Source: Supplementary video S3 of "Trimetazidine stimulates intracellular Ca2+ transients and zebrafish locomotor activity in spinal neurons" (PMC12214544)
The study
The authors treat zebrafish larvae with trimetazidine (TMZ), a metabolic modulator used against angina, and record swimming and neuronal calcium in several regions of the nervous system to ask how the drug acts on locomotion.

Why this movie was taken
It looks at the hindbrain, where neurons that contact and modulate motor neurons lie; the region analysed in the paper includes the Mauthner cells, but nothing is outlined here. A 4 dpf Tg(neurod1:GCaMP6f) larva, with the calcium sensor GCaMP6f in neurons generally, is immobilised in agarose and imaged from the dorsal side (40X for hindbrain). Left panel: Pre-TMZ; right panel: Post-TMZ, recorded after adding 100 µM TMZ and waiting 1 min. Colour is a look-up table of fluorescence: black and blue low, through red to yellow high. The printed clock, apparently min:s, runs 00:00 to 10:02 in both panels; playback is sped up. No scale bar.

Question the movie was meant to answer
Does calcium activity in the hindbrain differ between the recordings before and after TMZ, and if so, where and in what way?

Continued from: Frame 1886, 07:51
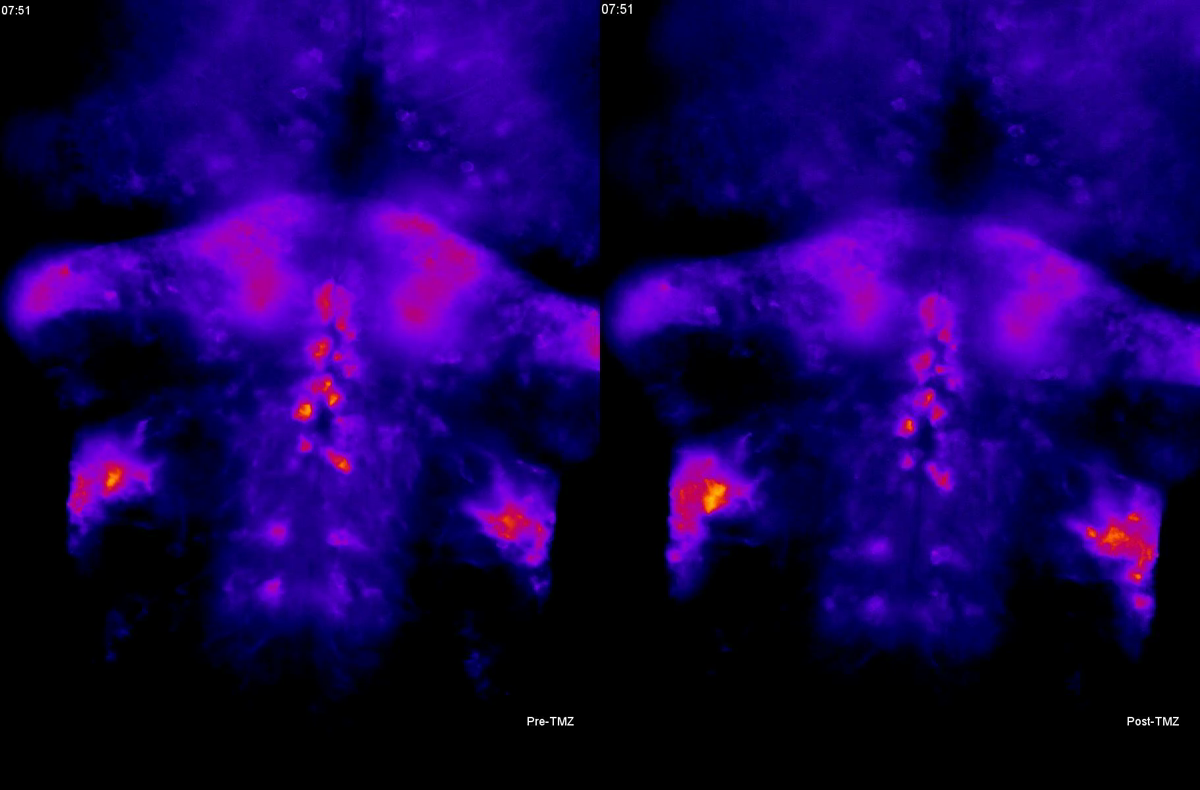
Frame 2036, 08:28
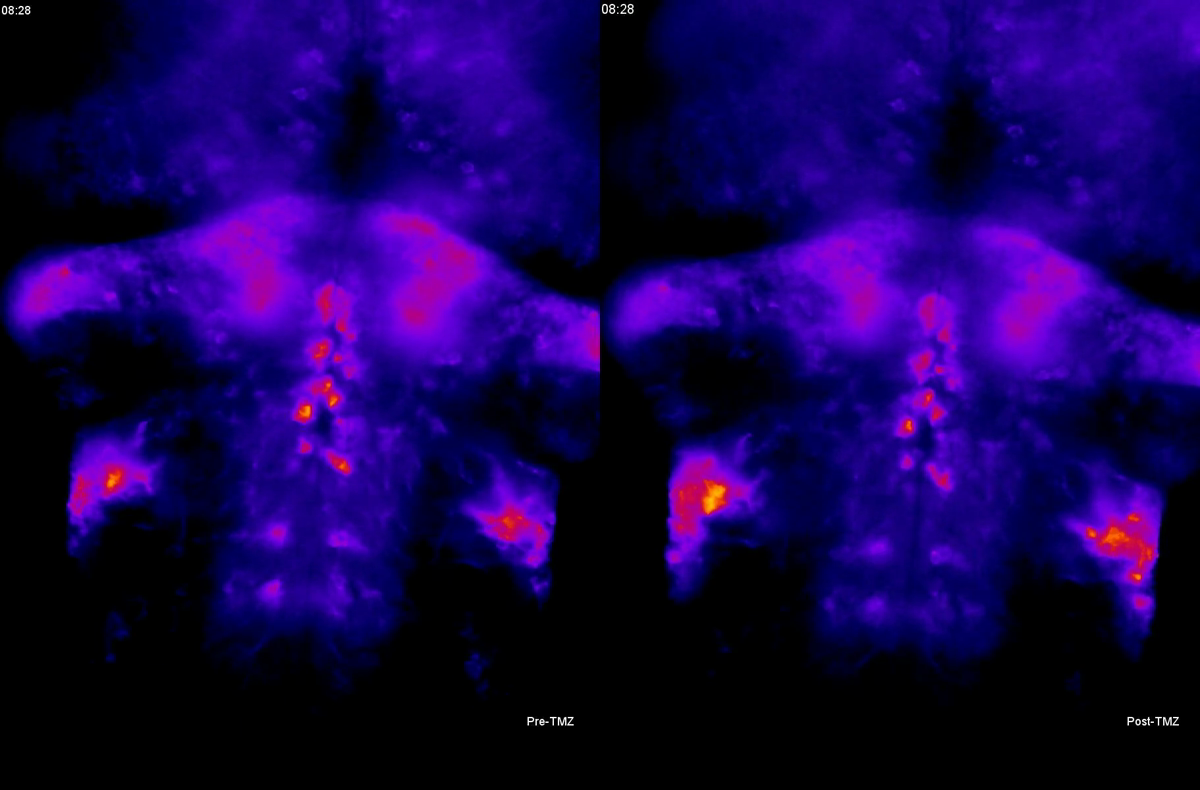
Before TMZ, the ganglia and hindbrain settle within a few seconds of their 07:50 bout, and then rest for half a minute. At 08:23 to 08:25 both ganglia brighten again, by more than a quarter, with a weaker rise in the caudal hindbrain. The signal stays high for two successive seconds and then decays, which fits repeated spikes in sensory neurons, probably around a small attempted movement since the head shifts slightly.

After TMZ, the hindbrain fires at 08:27. Its caudal signal rises by about a third on both sides, more on one, and the diffuse rise extends through the hindbrain and into the tectum; the ganglia join only by about 6%. There is little displacement. This is a hindbrain-led bout of the kind seen before the drug, but smaller, so the drug has not removed the circuit's ability to fire together.

The post-drug ganglia and tectum remain slightly above their values at 08:20 afterwards. A small step in focus or resting calcium could do this; the cerebellum, by contrast, stays at its low level in both recordings.

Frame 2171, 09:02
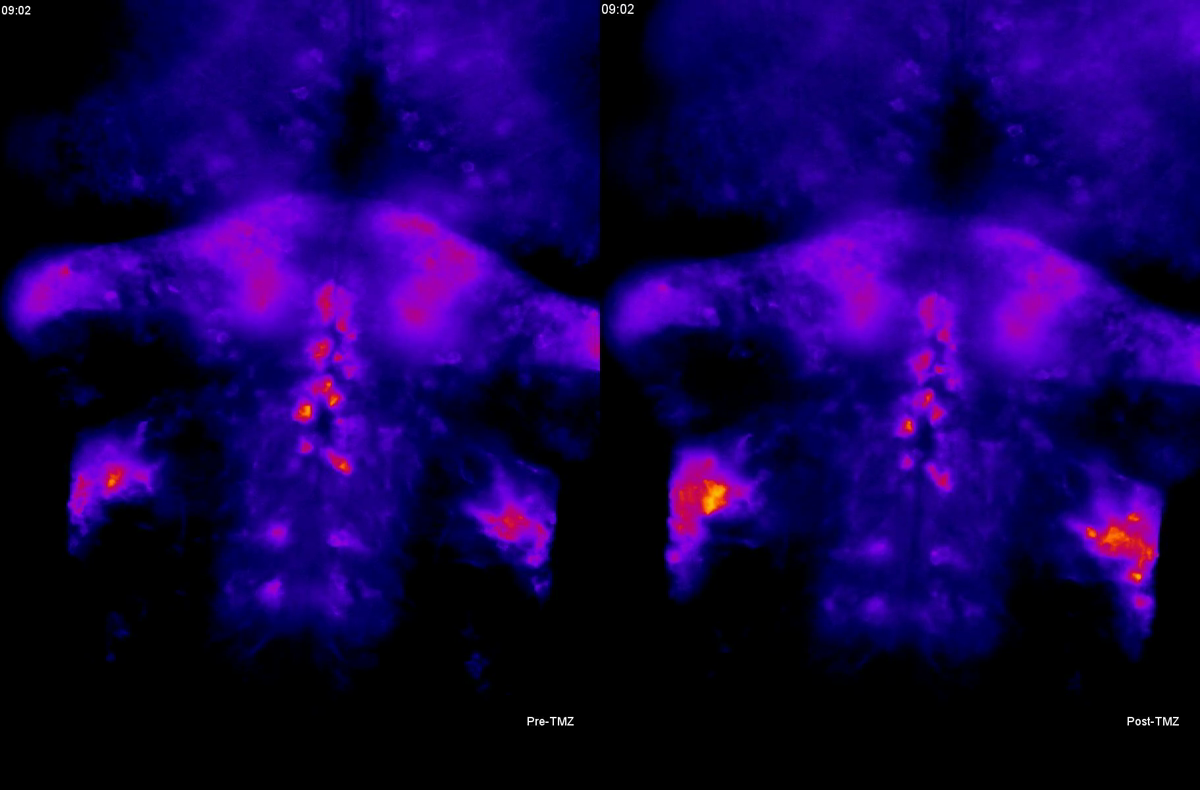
After TMZ, the hindbrain has another brief bout at 08:55. The caudal signal rises by about a third, more on one side than the other, peaks within a second or so and falls again, while the ganglia brighten only by about 5%. The stronger side is opposite to that at 08:27. The tissue barely moves, so shared firing in caudal neurons or neuropil is the best explanation; a one-sided motor command is possible but the tail is out of view.

Before TMZ, the ganglia and hindbrain decay from the 08:25 bout and stay quiet to 09:02, so for this half-minute the drug recording is the more active one.

Baselines now diverge between regions. The post-drug ganglia and tectum creep upward, as much through small steps at bouts as between them, whereas their pre-drug counterparts keep fading. The cerebellum is nearly level after TMZ. Rising resting calcium or tonic firing could lift ganglia and tectum, but so could slow movement of the tissue through the focal plane, and the diffuse, unsharp quality of the tectal rise keeps that possibility open.

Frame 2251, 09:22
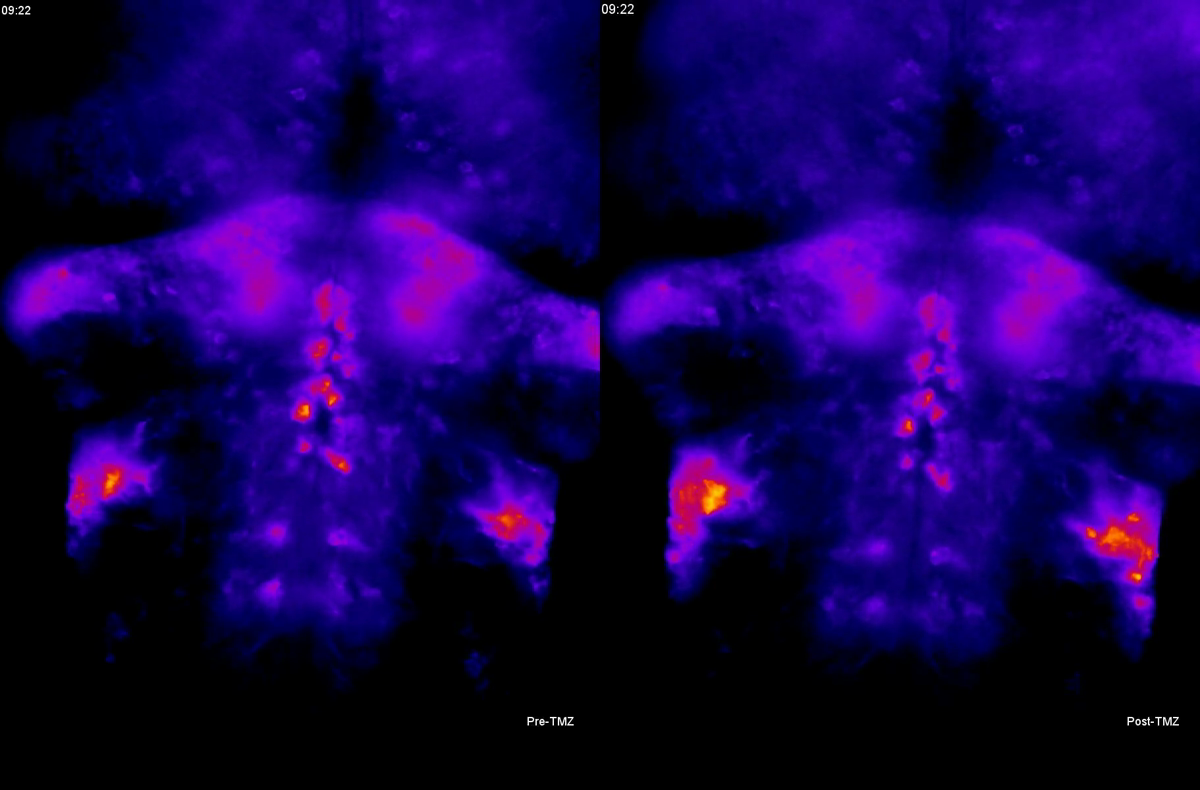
Before TMZ, the hindbrain fires twice. At 09:03 the caudal hindbrain brightens by more than half, mainly on one side, and both ganglia rise by about a sixth; the head shifts slightly. At 09:21 a larger bout takes in the caudal hindbrain on both sides, the midline row, the cerebellum and both ganglia, which rise by about a third. By 09:22 the hindbrain has nearly cleared while the ganglia are still raised and falling. Recruitment of the hindbrain and ganglia together, with a small movement, fits an attempted swim, the ganglia reporting the movement or the stimulus behind it. If they include lateral-line neurons, some of that response would be damped, because hair-cell output to afferents is suppressed by a copy of the motor command [PMC6947483]; their identity remains uncertain.

A patch of one tectum also brightens around 09:04.

After TMZ, no strong bout appears, only small steps at 09:07 and around 09:12 to 09:15, with ganglia and hindbrain rising by a few percent. The tectum on both sides continues to climb gradually and diffusely, which is not the pattern of a local assembly firing. Rising resting activity and a focal drift are both possible.

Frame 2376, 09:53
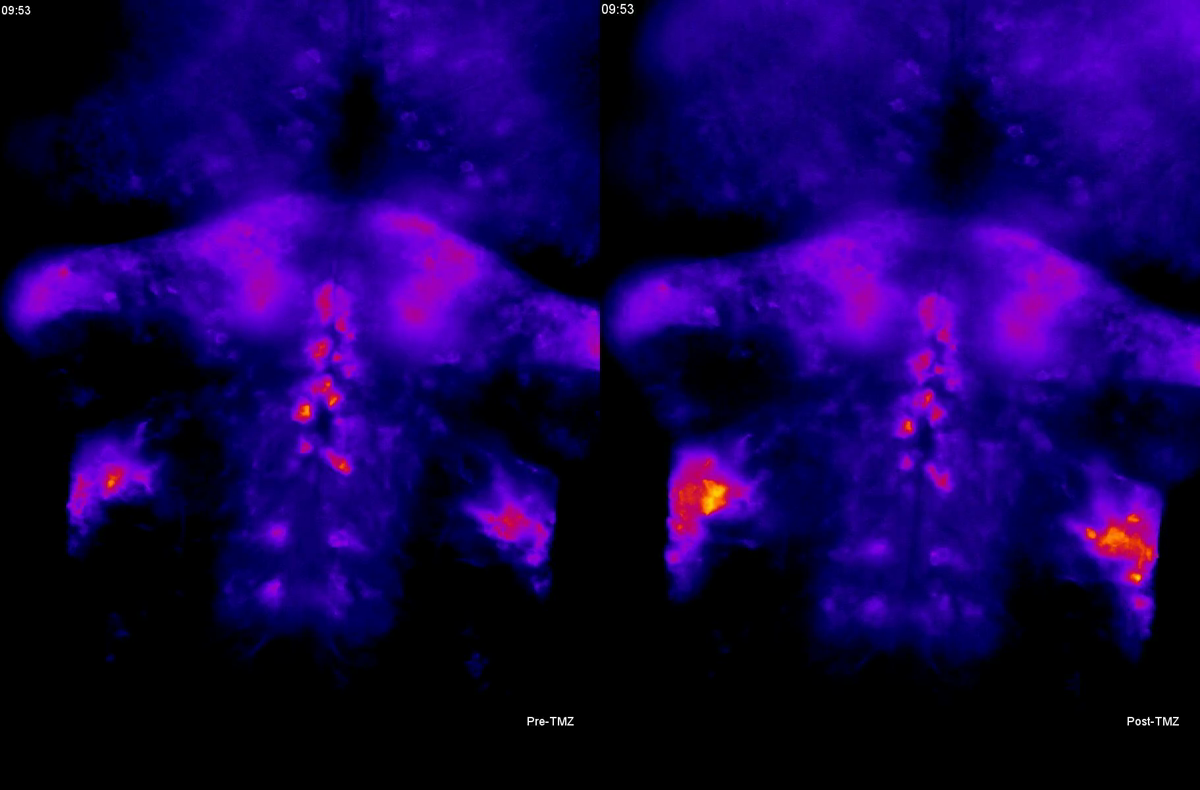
Before TMZ, both lateral ganglia decay from the 09:21 bout within a few seconds and then stay quiet to 09:53, with the head resting in place. At 09:32 the outer front part of one tectum lights up in a compact group and is dim again by 09:37. The same region fired at 00:12, 04:10 and 07:47, so it probably contains a recurring neuronal assembly. The ganglia and hindbrain do not join, which shows that this group can be active without the motor-like bouts.

After TMZ, the ganglia, midline row and hindbrain step up together by a few percent at 09:27 as the tissue shifts very slightly. The hindbrain part decays over several seconds, the ganglia keep their new level. A weak bout combined with a small focal change would explain both parts. The tectum continues to brighten broadly on both sides through 09:53. Its rise is smooth, lasts minutes and lacks the sharp spots of a group discharge, so it is probably raised background calcium, light from deeper layers or slow drift rather than repeated bursts.

The cerebellum stays nearly level after TMZ, so brightening is confined mainly to tectum and ganglia.

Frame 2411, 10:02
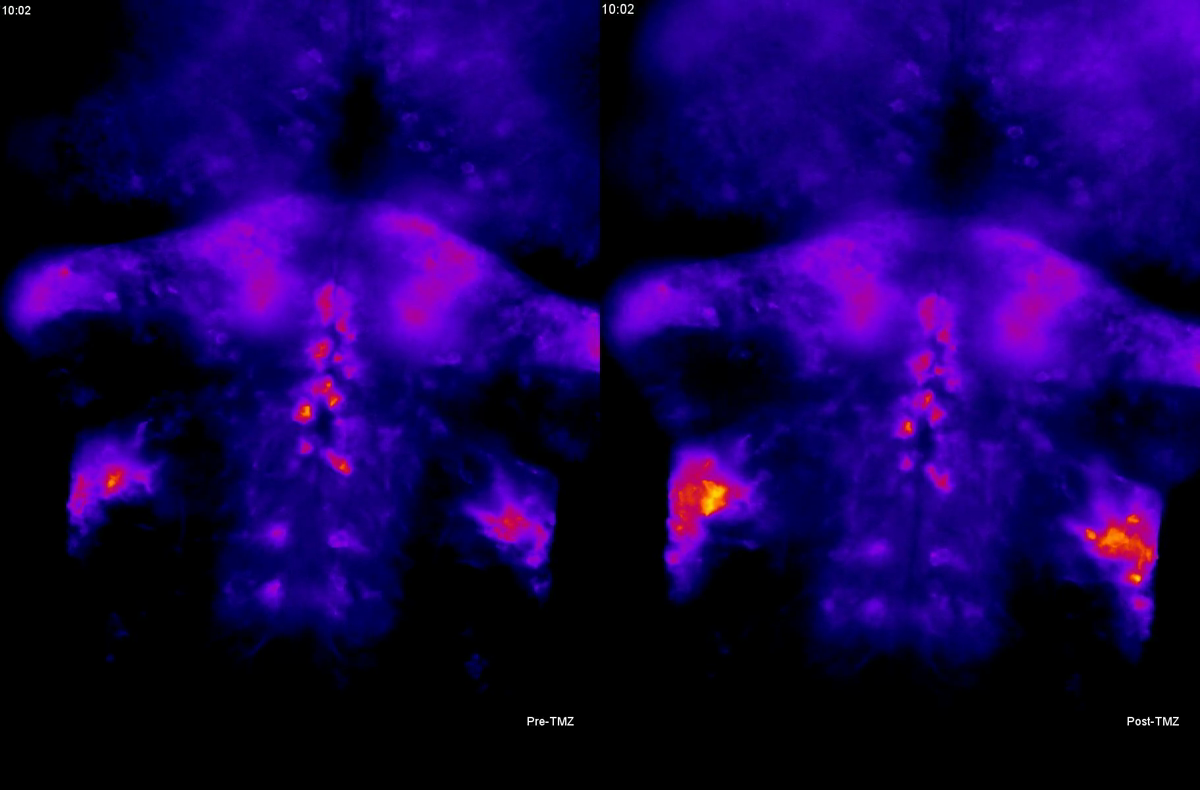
The caudal hindbrain fires a brief bout in both recordings. Before TMZ, at 09:55, its diffuse signal rises by about four-fifths of the low resting value between and behind the paired caudal clusters, more strongly on one side. Both ganglia join with a rise of about 15%, and the midline row brightens slightly. By 09:56 the hindbrain has nearly cleared, while the ganglia are still raised and settle over the following seconds. A short motor command with accompanying sensory activity fits this, and the near absence of displacement argues against movement as the source.

After TMZ, also at 09:55, the caudal hindbrain rises by about a quarter and decays over several seconds, with the ganglia up only about 5%. The two recordings were made separately, so the matching time is coincidence. The drug recording thus ends with the same kind of event, but less than half as large.

By 10:02 the cerebellum and caudal clusters have similar levels in both recordings, whereas ganglia and tectum are brighter after TMZ. Activity is therefore weaker in this post-drug bout, but not abolished; focus, arousal or time could contribute to the difference.

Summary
The hindbrain turns sensory input into commands for spinal swimming circuits; firing admits calcium, which brightens GCaMP6f. Both recordings show second-long bouts that rise together in the caudal hindbrain and the lateral clusters, probably cranial sensory ganglia. Some are ganglion-dominated (before TMZ at 00:20, 05:31, 06:15), others hindbrain-dominated and sometimes one-sided (05:53, 06:53, 09:55). The head is smeared by fast movement at 04:50 and 05:21 before TMZ and 03:01 after it, and often shifts slightly in other bouts, so many are probably attempted swims.

Two further patterns are clear only before TMZ. A compact group in the outer front of one tectum fires repeatedly (including 00:12, 04:10, 09:32), and neurons near the back of the midline row brighten for tens of seconds around 02:43, 04:30 and 05:40.

Baselines drift beneath these events. Cerebellum, midline neurons and caudal clusters fade in both recordings. The ganglia lose about a third of their brightness before TMZ; after TMZ they fade, then recover to their starting level from about 07:20, as the tectum brightens diffusely.

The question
Activity differs, mainly in strength and later rate. With the same threshold, 25 hindbrain or ganglion bouts were counted before TMZ and 15 after. The first five minutes have 10 each; the rest has 15 before and 5 after. The median rise after TMZ is about a third as large in the ganglia and half as large in the caudal hindbrain. Clear post-drug bouts at 00:02, 01:50, 04:55, 08:27 and 09:55 show that the circuit still fires. Images were sampled about every 1.25 seconds, so very brief bouts may be missing, and the comparison assumes equal display scaling.

The baseline contrast is weak evidence. The cerebellum and caudal clusters start dimmer after TMZ, but pre-drug levels fall to the same range by 10:02. One larva without a vehicle control cannot separate drug from time, bleaching, focus or arousal.

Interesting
1. Bouts persist after TMZ but are smaller. The drug may reduce how many neurons join each bout or how strongly they fire; confidence is low to moderate, because dimmer sensor or a changed focal plane would also shrink them. Vehicle controls with motor-nerve recording and a calcium-insensitive red marker would test this.

2. The stronger side of the caudal hindbrain changes from bout to bout (05:53 against 06:53 before TMZ; 08:27 against 08:55 after). These may be turn commands, since hindbrain populations are laterally selective in other larvae [PMC3674334]; confidence is low to moderate. Imaging with the tail free would show whether side predicts turn direction.

3. The tectal group that recurs before TMZ has no sharp counterpart after it, whereas the late post-drug tectal rise is smooth and bilateral. The first is probably an intrinsic assembly (moderate confidence); the second may be raised resting calcium or slow drift (low confidence). Single-cell tracking in darkness, with volumetric imaging, would separate them.

